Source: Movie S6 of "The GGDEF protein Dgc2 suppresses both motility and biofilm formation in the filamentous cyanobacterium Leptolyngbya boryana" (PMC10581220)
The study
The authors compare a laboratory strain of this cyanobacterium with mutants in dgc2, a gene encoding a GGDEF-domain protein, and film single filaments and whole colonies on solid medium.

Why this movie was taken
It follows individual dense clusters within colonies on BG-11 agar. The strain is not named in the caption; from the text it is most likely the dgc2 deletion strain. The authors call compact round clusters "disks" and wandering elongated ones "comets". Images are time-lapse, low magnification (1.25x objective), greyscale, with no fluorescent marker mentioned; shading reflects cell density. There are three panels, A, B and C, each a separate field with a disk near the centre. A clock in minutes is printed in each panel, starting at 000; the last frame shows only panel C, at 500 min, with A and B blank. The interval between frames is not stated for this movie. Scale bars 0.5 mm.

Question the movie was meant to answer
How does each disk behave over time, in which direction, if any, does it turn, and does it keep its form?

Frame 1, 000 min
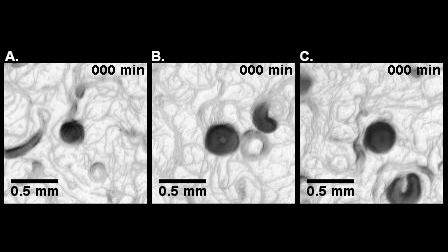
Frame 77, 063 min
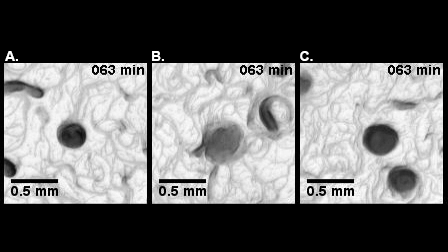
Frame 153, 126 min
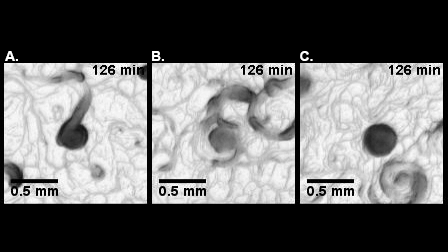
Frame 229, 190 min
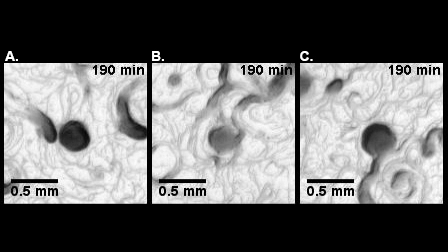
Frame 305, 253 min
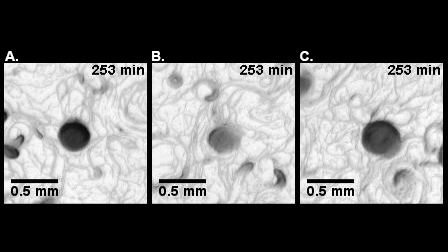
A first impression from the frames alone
The short-lived neighbouring disk may also have reversed before it dispersed. From 0 to 28 min the free end of the hooked mass curls over the top to the left and inward, a counterclockwise winding. After closing (about 43-70 min) it pales and opens into a spiral. Its dense patch then appears at upper left at 100 min, upper right at 113, right at 126 and slightly lower at 128 min, which reads as clockwise. If so, this is a second case of reversal preceding loss of form, hours before the central disk does the same. A coil wound by leading ends would be expected to unwind if its filaments reverse. The notes do not mention a direction change here.

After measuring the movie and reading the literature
A small bacterial disk reversed, then unwound
In one cluster, a crescent of gliding cyanobacterial filaments curled counterclockwise into a small disk, stalled, then turned clockwise as it paled and opened into a spiral, much as the authors reported for the larger disk beside it.

Two limits come first. Filament reversal cannot be tested here because filaments are not resolved, and this is one cluster with no independent repeat. Secure clockwise turning also does not come before paling; only a stall does.

The cluster below and right of the central disk in panel C is a comet that wound itself up and came undone. The panel is a crop of Movie S3B from about 500 min. The parent film shows a dense crescent circling counterclockwise, following its own track inward and closing into a compact disk for roughly 50 min.

The first reader's direction change is real. Kymographs show counterclockwise bands until about 60-70 min and then an unbroken clockwise slope to about 130 min. Mean flow falls from +0.9 deg/min to zero at 50-60 min, stays near -0.2 until about 75 min, and reaches -0.8 at 80 and -1.6 at 120 min. The -0.2 is no larger than an error seen in disk C. The S3B file gives the same sign change, and the three central disks come out with the expected directions.

Density is flat to 73 min and then falls, as area grows from its 62-min minimum. So rotation stopped about 20 min before paling, while fast clockwise turning and paling began together. Cause and effect are open.

The simplest reading is that most filaments reversed and the coil ran back out along its tracks, as single Lyngbya filaments do on slime. A head turning round inside the coil, or a contact, remains possible: wisps touch the edge at 64-83 min. Against a tidy picture, the dense patch shifts counterclockwise in stills at 80-90 min, core readings change sign repeatedly, and two methods disagree on whether rim or core turned first.

Both filmed reversals, this one and the central disk's, ended in loss of form (2 of 2, one field). But of five break-ups examined, two were clockwise from the first motion detected, and the Movie S7 disk shed a comet and stopped without sustained clockwise turning. Reversal is not required for collapse.

The source paper already states that some disks turn clockwise and then collapse, citing the central disk of this panel. The passages and legends read do not mention the neighbour. Its census, every 100 min, lists no clockwise disk at 600 min. Fig. 6B itself could not be opened. In Pseudanabaena, direction changed only after mergers. What is left is one extra, short-lived example of a published pattern, with its coiling on film.

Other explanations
(a) The head made a U-turn inside the coil and led material out CW without filament reversal: about 20%. For: a dark bar forms and turns in the centre at 40-60 min, and core flow is often still CCW when the rim has stalled. Against: no escaping head is seen before the rim turns CW.
(b) Contact with other filaments drove the change: about 12%. For: wisps touch the top edge at about 64-83 min, and in Pseudanabaena direction changed only after a merger. Against: no comet is seen to merge before the stall.
(c) Density wave, different patches, aliasing, drift or cropping: about 8%. For: the CCW-like shift of the dense patch at 80-90 min against CW rim flow. Against: continuous kymograph slopes, sign controls, uncropped S3B view.
Separate from these: loosening may come first and CW turning follow from it. The timing does not exclude this.

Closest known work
Nearest: PMC10581220 (source, opened): reversal then collapse of the central disk in the same panel. Left as new: one further, earlier, short-lived case whose coiling origin is on film.
PMC8365994 (Pseudanabaena, opened): disks arise from self-following comets; direction changes only exceptionally, after a merger; reversals are rare inside dense clusters; a comet collision can collapse a disk. Differs: no merger seen before the stall.
PMC12956854 (Lyngbya, opened): a reversing filament backtracks its slime trace and so turns the other way. Single filaments, no disks.
PMC4284469 (Phormidium, opened): parts of one spiral move CW and others CCW, tightening and relaxing, but the spiral persists.
The Flavobacterium vortex paper cited by the source (CW just before stopping) was searched for but not found or opened.

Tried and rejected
Whole-panel registration was not applied: it follows the disks (7 px cumulative). The first S3 survey gave no output. The second reads near zero for uniformly dark disks, including most of the S3C and S3D disks, so its small sign changes are not counted and it cannot show that other disks did not reverse. Track 6 is a comet meeting a small disk. Track 12 winds up CCW and then stops. Track 73 in S3D was rechecked with wrong coordinates and is untested. S3B track 0 is CW from the first motion detected and opens into a ring; its earlier direction is off film. Apparent CCW flow after 165 min comes from faint remnants and was not used. The claim that CW turning comes before paling was narrowed: the -0.2 deg/min readings at 60-75 min are within the error seen in disk C.

